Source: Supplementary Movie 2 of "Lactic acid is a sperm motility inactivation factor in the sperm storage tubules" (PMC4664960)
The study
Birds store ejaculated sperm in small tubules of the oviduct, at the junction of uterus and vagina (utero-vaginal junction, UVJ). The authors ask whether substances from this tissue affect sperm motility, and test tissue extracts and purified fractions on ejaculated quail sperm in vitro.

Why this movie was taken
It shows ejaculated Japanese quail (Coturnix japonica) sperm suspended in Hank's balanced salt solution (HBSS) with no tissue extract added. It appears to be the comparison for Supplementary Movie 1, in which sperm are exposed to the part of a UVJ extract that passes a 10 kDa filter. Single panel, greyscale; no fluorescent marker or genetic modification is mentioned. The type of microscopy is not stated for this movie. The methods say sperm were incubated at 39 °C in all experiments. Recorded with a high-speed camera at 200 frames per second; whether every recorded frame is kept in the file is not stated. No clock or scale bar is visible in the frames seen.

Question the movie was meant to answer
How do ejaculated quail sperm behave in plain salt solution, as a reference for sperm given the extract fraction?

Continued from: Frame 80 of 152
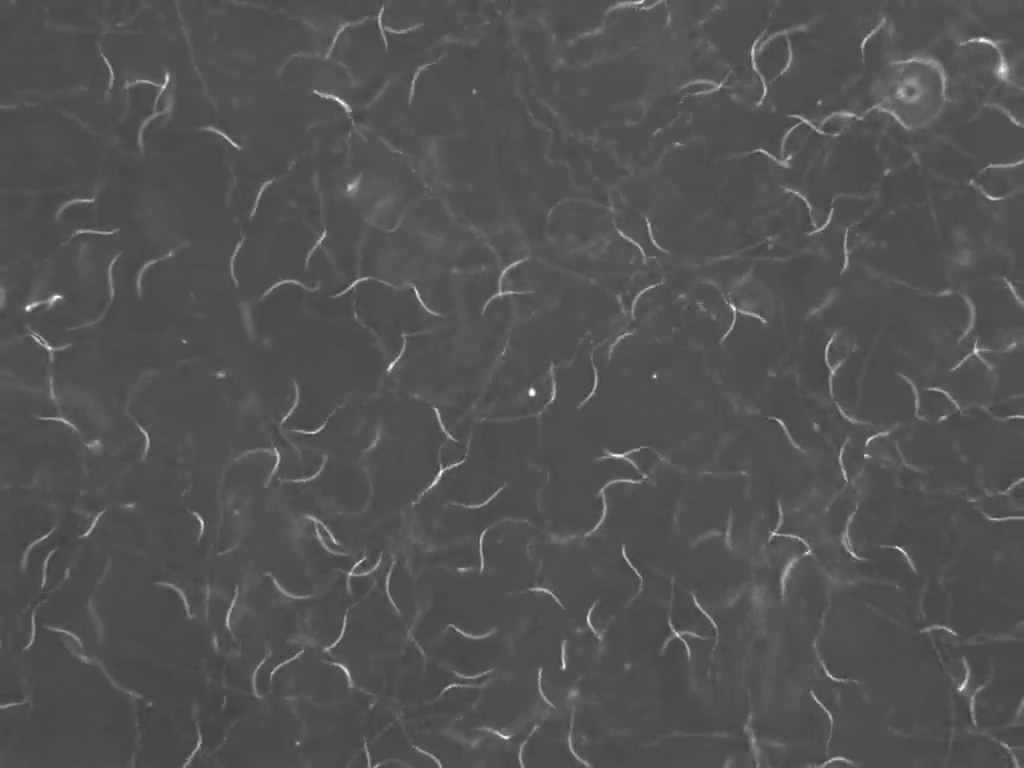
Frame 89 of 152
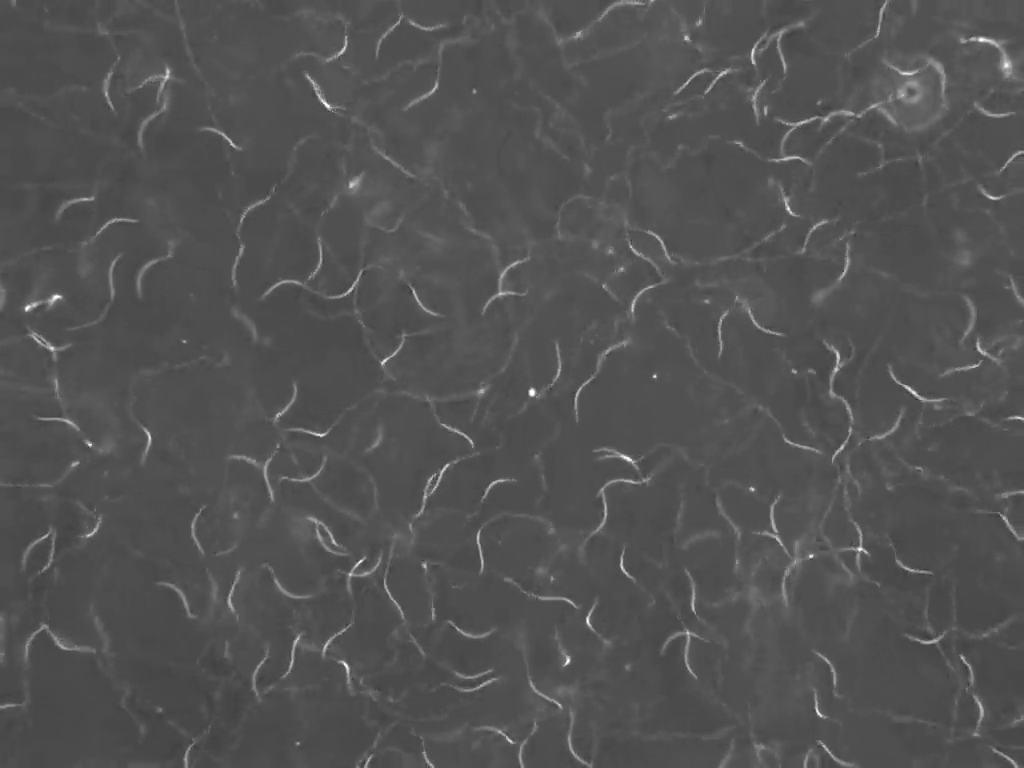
The motile sperm complete about another half beat in salt solution, again with a quicker reversal and slower relaxation. The cell right of centre goes from a shallow S to the opposite curve within about five frames, then flattens as it creeps forward about half a head length. Its tail emerges behind it as a long wave, consistent with bends running along the flagellum, though it may also be coming into focus.

The upper-centre pair keeps its heading as its S-shaped heads close into a narrow lens. To their right, the inverted V widens and one head moves ahead, opening a gap at the apex; this weakens my suggestion that those cells were snagged together. Farther right, a head reverses its curve and extends into a neighbour, making a chain, so contacts form as well as break.

In the centre, crossed heads rearrange into near-parallel arcs beside an S-shaped sperm that hardly moves. Several left-hand arcs also stay fixed, so active and inactive cells persist under the same conditions.

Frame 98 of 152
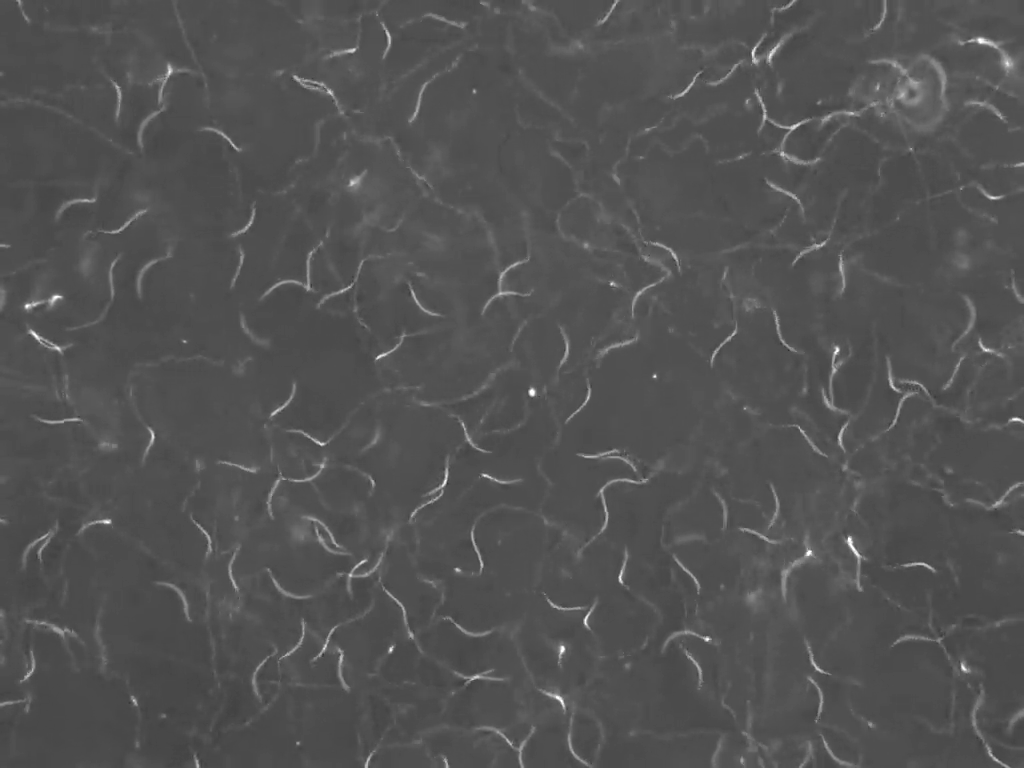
The motile sperm complete another half turn in plain salt solution, but crowding now seems to cost some of them progress. The cell right of centre reverses its curve within about four frames, then flattens over the next five. This time it advances only about a quarter of a head length, half as far as in the interval before. It comes up against a neighbour's head, and the two form a V before a small gap opens, so physical hindrance probably wastes some of its thrust.

The upper-centre pair loses its formation: one head reaches the end of a still head near the centre and fades, probably leaving focus, while its partner moves on beside it. To their right, the former inverted V comes fully apart as each head bends independently and advances, which argues against lasting adhesion there. Lower down on the right, three heads briefly join into a U, then separate within about five frames.

On the left, several arcs stay fixed in place and shape while neighbours reverse their curves, so the mixed activity persists.

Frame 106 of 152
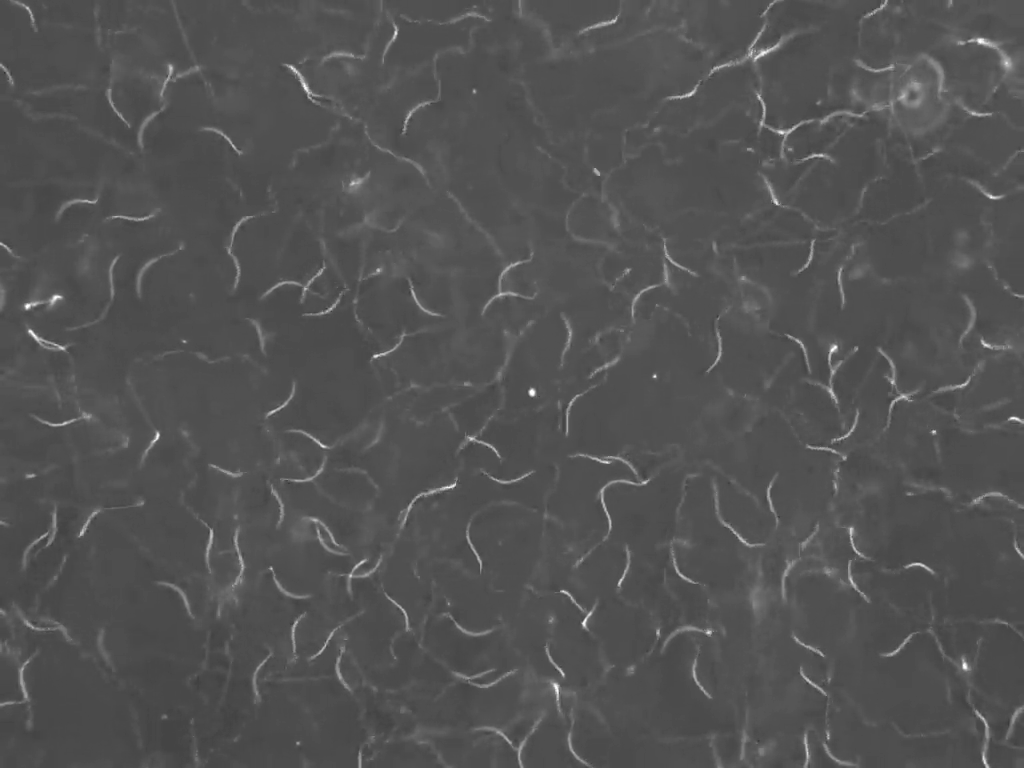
Several sperm complete roughly another half turn in salt solution, and one now suggests that the movement is not confined to a plane. In the lower centre, a head first appears as a short, intense spot and lengthens into a full arc within about four frames. It was probably pointing toward the viewer and tilted into the focal plane, which adds weight to rolling or three-dimensional beating behind the curve reversals, though one cell cannot settle it.

Just right of centre, a head passes through an S-shape and reverses within three or four frames, then deepens its new curve as it advances about a quarter of a head length. Nearby, another reverses within about four frames and then slides into a neighbour's head. The tight pair in the upper left closes into almost a single line and keeps advancing ahead of long, wavy tails, still together since the first frame, about half a second if every frame was kept.

Two crossed heads below centre barely shift, and many left-hand arcs stay fixed, so the mixed activity persists.

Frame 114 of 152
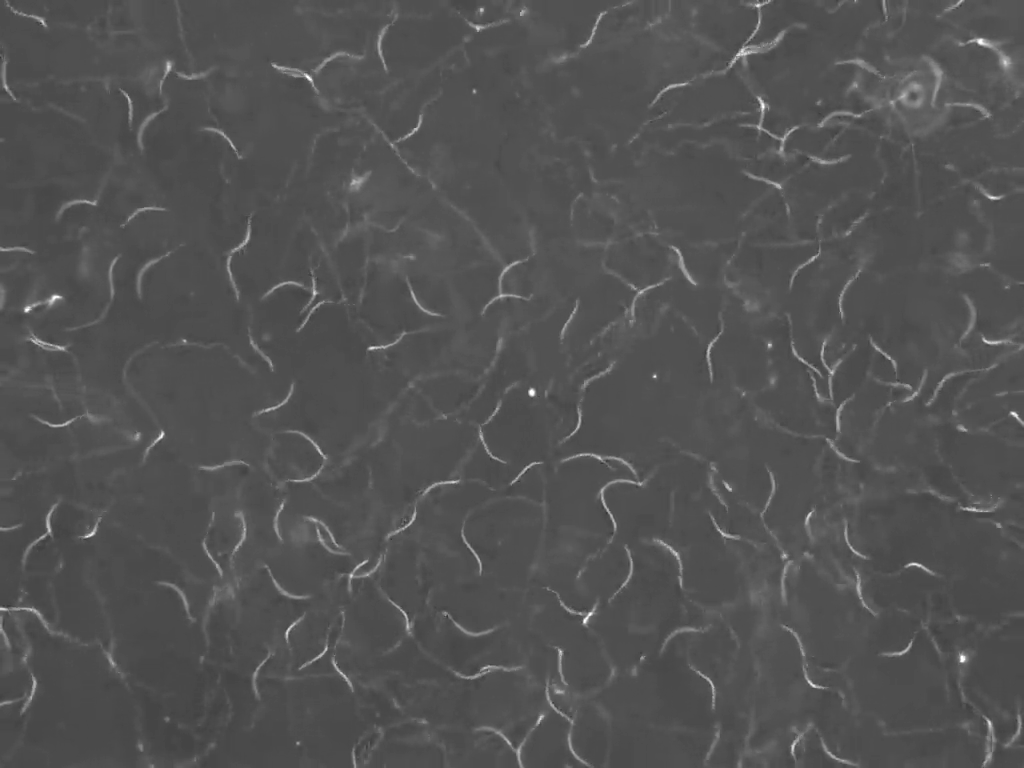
Many sperm complete about another half turn in salt solution, each at its own pace. Near the right edge, an arched head becomes cup-shaped within about four frames, then flattens over the next four. Its two phases take equal times, so the quick reversal and slower relaxation of the cell I first followed are not general; across swimmers the two last about the same. Below and left of it, another reverses within a similar time and stays strongly bent, probably because each flagellum beats independently.

Swimming also carries cells past one another. In the right half, a head that met its neighbour at a corner slides onward by roughly half a head length, again favouring passing contact over firm adhesion. The tight pair in the upper left is the exception: its heads reopen into a narrow lens, yet stay joined as they advance. A bright head tip in the right-hand cluster fades within about two frames, perhaps by tilting, which weakly supports out-of-plane motion.

The crossed heads just above the centre and several left-hand arcs do not change, so the inactive fraction persists.

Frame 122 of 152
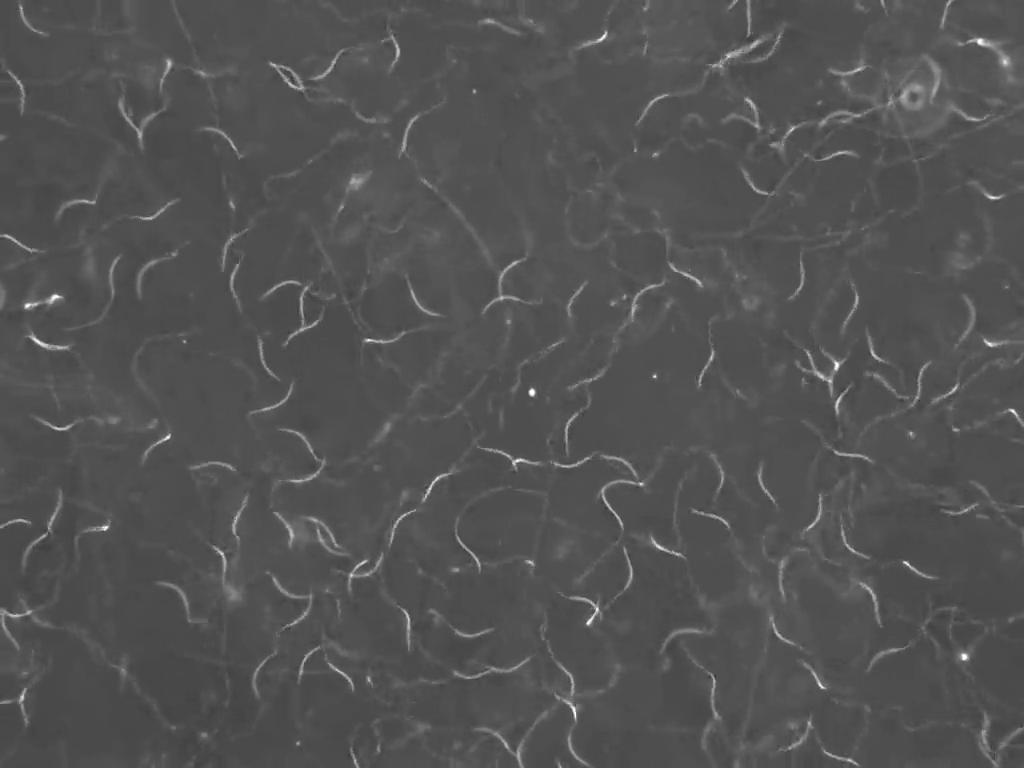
Motile sperm complete about another half turn in salt solution, and two more cells suggest that they beat or roll in three dimensions. Right of and below centre, two heads first appear as short marks and lengthen into full arcs within about eight frames, probably as tilted heads swing level with the focal plane. This strengthens the case for out-of-plane motion first made from a single cell, although these cells might also have risen into focus. Beside them, another head reverses its curve within about four frames, then keeps it while moving on.

Below centre, a swimmer reverses its curve as its front slides across a nearly still sperm, whose bright end keeps its place. The still cell's head looks short, probably because it is tilted out of the plane, so the bright point and the reversing curve belong to two different cells.

In the right-hand cluster, branching heads fold into a compact star, and two left-hand heads now meet in a V; crowding still makes contacts. Other left-hand arcs remain fixed, so the inactive fraction persists.

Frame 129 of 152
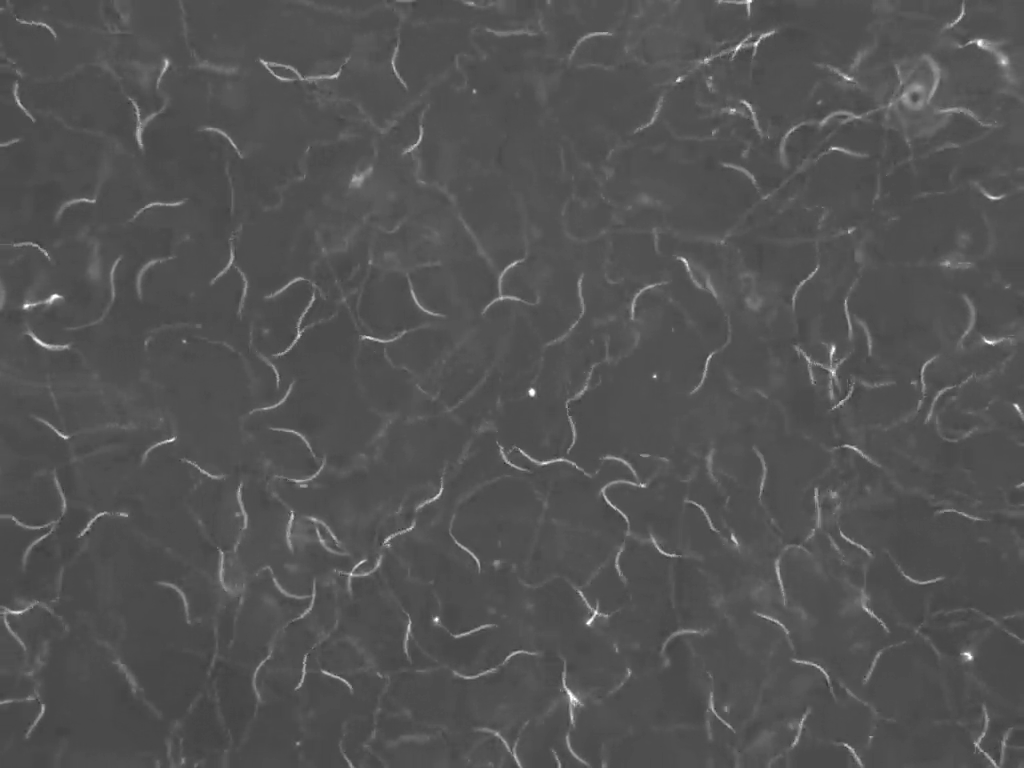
Motile sperm still beat vigorously in plain salt solution, but not all at one pace. Right of and below centre, one curved head reverses its curve within three frames and swings most of the way back by the seventh. If every frame was kept, it makes about 19 turns per second, among the fastest here, so the 12–14 per second of the first cell should not be applied to every sperm. A neighbour needs the entire interval for a single reversal, near 14 per second, probably because each axoneme sets its own rhythm under its own mechanical load.

Below centre, the swimmer crossing the bright-ended still sperm pushes its front out on the far side while its tail trails where it came from, so it is passing over that cell rather than swinging from a tether. In the upper left, a third sperm advances and meets the rear of the tight, lens-shaped pair, while the right-hand star changes shape without dispersing.

Several left and central arcs stay rigid beside neighbours that reverse curvature, so activity still differs cell by cell in the same medium.

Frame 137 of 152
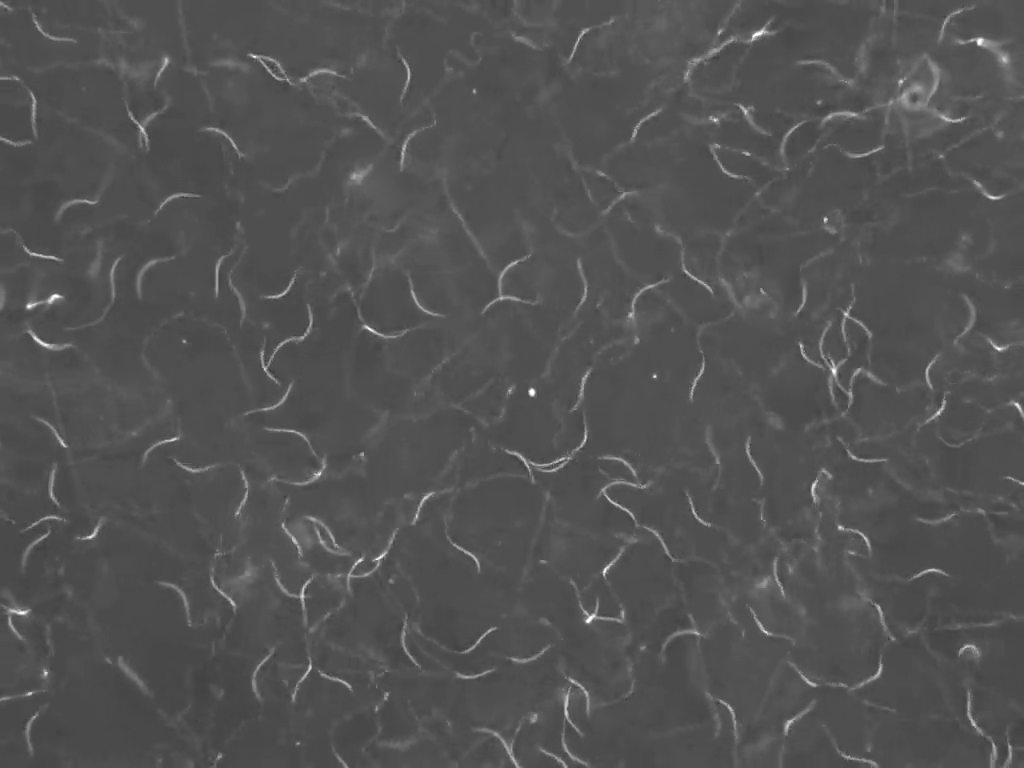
The motile sperm keep beating in plain salt solution, and their contacts now show two different behaviours. In the right-hand cluster, the compact star opens into wider branches and loops within about four frames, yet the heads still cross at the same bright point. That point lies on a still head that has been there since the first frame, often with another curving head against it. Swimmers therefore probably run into an unmoving cell there and some catch on it, while their flagella swing the free parts. Below centre, by contrast, the swimmer's head now lies mostly beyond the fixed bright end, so it slides across that still cell instead of staying with it.

Elsewhere swimming makes new contacts. In the lower right, an arched head becomes a cup within about three frames, keeps that curve and meets a neighbour to form a broad U. Near the right edge, a bright spot lengthens into a small arch, probably a head tilting toward the focal plane, which adds to the evidence for out-of-plane motion.

The crossed heads near the centre and several left-hand arcs remain unchanged, so the inactive fraction persists.

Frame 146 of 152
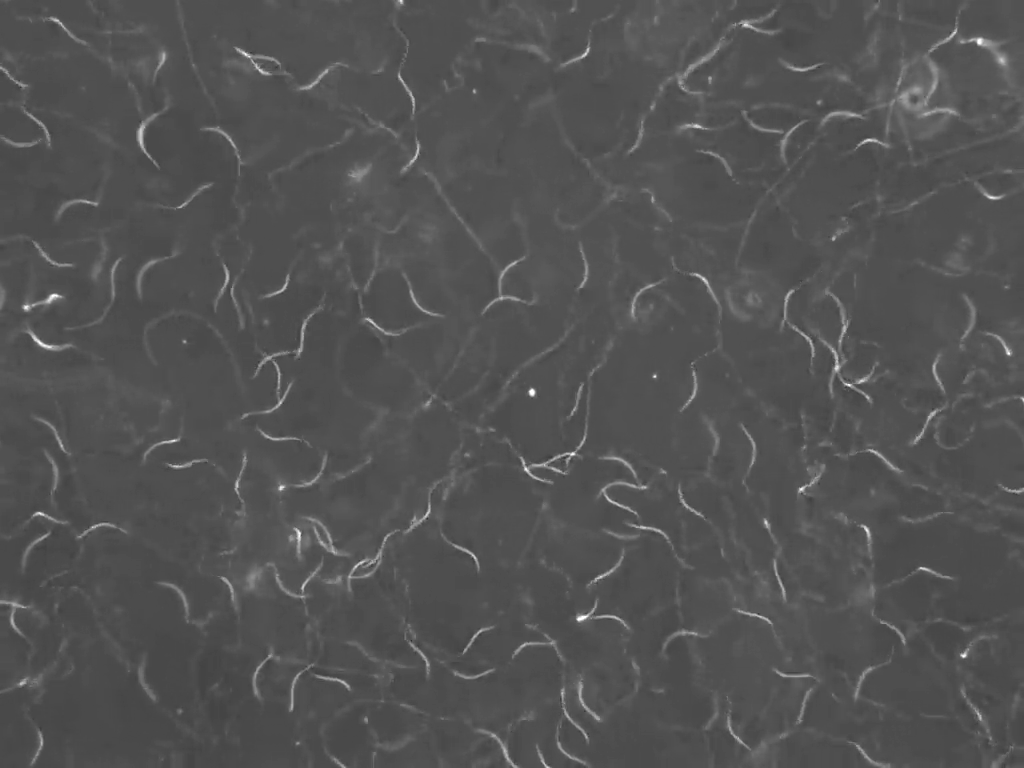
Motile sperm complete another half turn in plain salt solution, and neighbours again differ in both timing and progress. Right of centre, one head deepens its curve, passes through an S, and reaches the opposite curve about five frames later while hardly advancing. The cell below and to its right reverses within about three frames, deepens its new curve and creeps forward by about a quarter of a head length. Similar turning thus gives unequal travel, probably because surface drag and crowding differ from cell to cell.

Contacts again separate into two kinds. The broad U in the lower right comes apart, so that meeting was brief. Below centre, the swimmer has nearly cleared the bright-ended still sperm, after about 0.2 s of overlap if every frame was kept. The right-hand star, in contrast, unfolds into longer strands yet keeps its bright crossing point on the still head.

The crossed heads near the centre and several left-hand arcs hardly change, so inactivity persists beside vigorous beating.

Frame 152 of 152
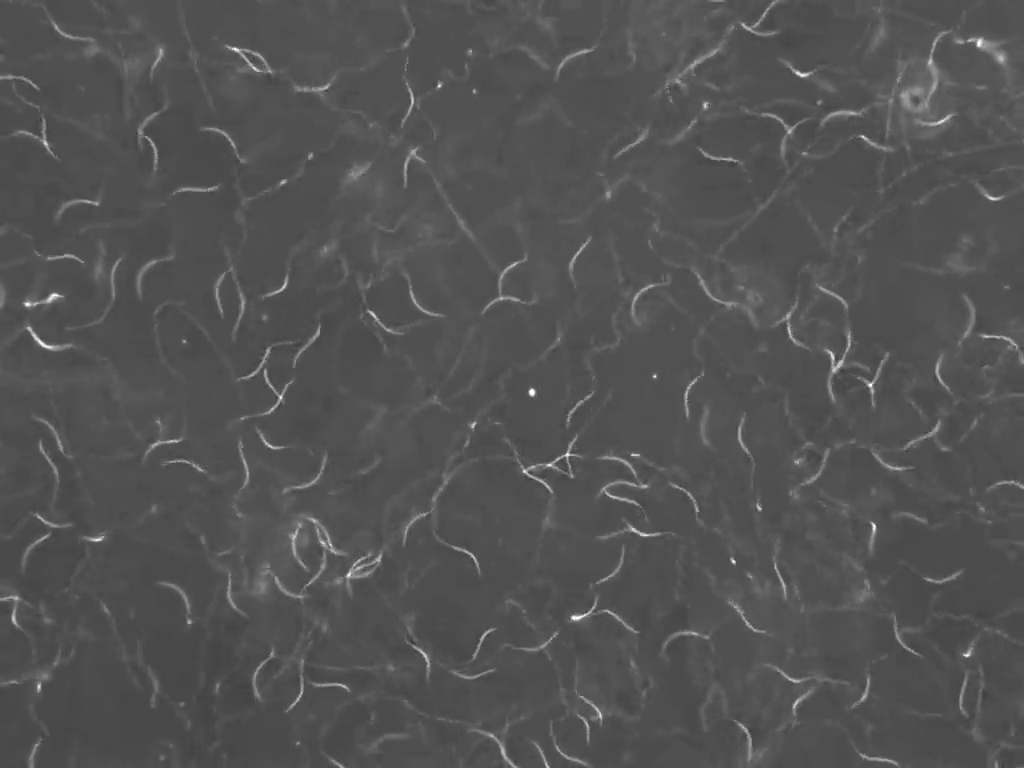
The motile sperm end the movie still swimming in plain salt solution. If every frame was kept, the record covers about 0.75 s, and the typical pace is near 12 turns per second in both its first and last quarter, so activity shows no decline. Right of centre, one head passes through an S and reaches the opposite curve in about six frames, with little advance. Below it, another turns from arch to cup in about two frames, then relaxes into a shallow S.

Nearly all swimmers followed have turned with the same front-to-rear order, as expected if stiff helical heads roll in one fixed direction. Small bright points appear in rows along otherwise faint tails within two or three frames. They probably mark flagellum segments turning toward the viewer, which supports three-dimensional beating, though focus crossings could look similar.

The right-hand star keeps its main crossing while a second contact slides outward, so it is not one shared knot. Below centre, the swimmer has moved on from the bright-ended cell.

Several left-hand arcs remain rigid. Of the crossed heads above the centre, the upper has kept its shape while the lower has slowly turned, so the least active cells are not all motionless.

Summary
Each quail sperm swims by bending its flagellum: dynein motors, burning ATP, drive the bends (known from other work). The movie spans about 0.75 s if every recorded frame is kept, and times below assume so. About three in five of the heads that could be followed swam, in different directions, at a median of nearly six head lengths per second. The rest divided about equally between cells that turned slowly in place and cells that kept place and shape. Swimming heads passed from a C through an S to the opposite C at about 7–18 turns per second (median 12.5), most likely because a stiff, slightly helical head rolls. The cell followed longest slowed from about 18 to 12 per second, but the population's pace did not fall. Most contacts formed and parted, some as swimmers slid across still cells. One pair swam joined side by side throughout, and on the right a still head had others caught against it from the first frame. No mass agglutination developed.

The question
In plain salt solution, ejaculated quail sperm form a mixed population: most swim, some are held or only turn slowly, and a minority appear inactive. The movie answers the question partly. Swimming shows well in frames 12–56 and persists in frames 129–152; comparing frames 1, 48, 80, 122 and 152 shows the unmoving cells. Saline alone therefore neither prevents nor quickly stops motility. Followed the same way, no head swims in the recording with the extract fraction (Supplementary Movie 1), where most tails lie straight; one recording of each cannot replace replicates. Tails are too faint to score every waveform, and under a second says nothing about endurance.

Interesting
1. Heads reverse curvature through S-shapes at constant length, and their strongest curve equals that of still heads. Nearly all swimmers show the same front-to-rear order, and short bright marks lengthen into arcs (frames 106, 122). Rolling of a helical head in one fixed direction is likely; human sperm heads also rotate in a conserved direction (PMC10729817). A travelling bend in a flexible front end is not excluded. Three-dimensional high-speed imaging with nuclear and mitochondrial dyes would separate these.

2. Contacts differ in fate. Two heads in the upper left swim as a unit for about five head lengths (frames 1, 40, 64, 98, 129), whereas other neighbours part within tens of milliseconds. Joining is clear; whether by adhesion, entangling or a malformed double cell is a guess. Coated chambers, gentle flow and surface-sugar labels would test it.

3. Rigid sperm lie beside vigorous ones in one medium, so individual cells probably differ in viability, energy or signalling state. The difference is clear, its cause unknown. Viability, membrane-potential and calcium dyes, followed by a motility stimulus, could distinguish dead from quiescent cells.

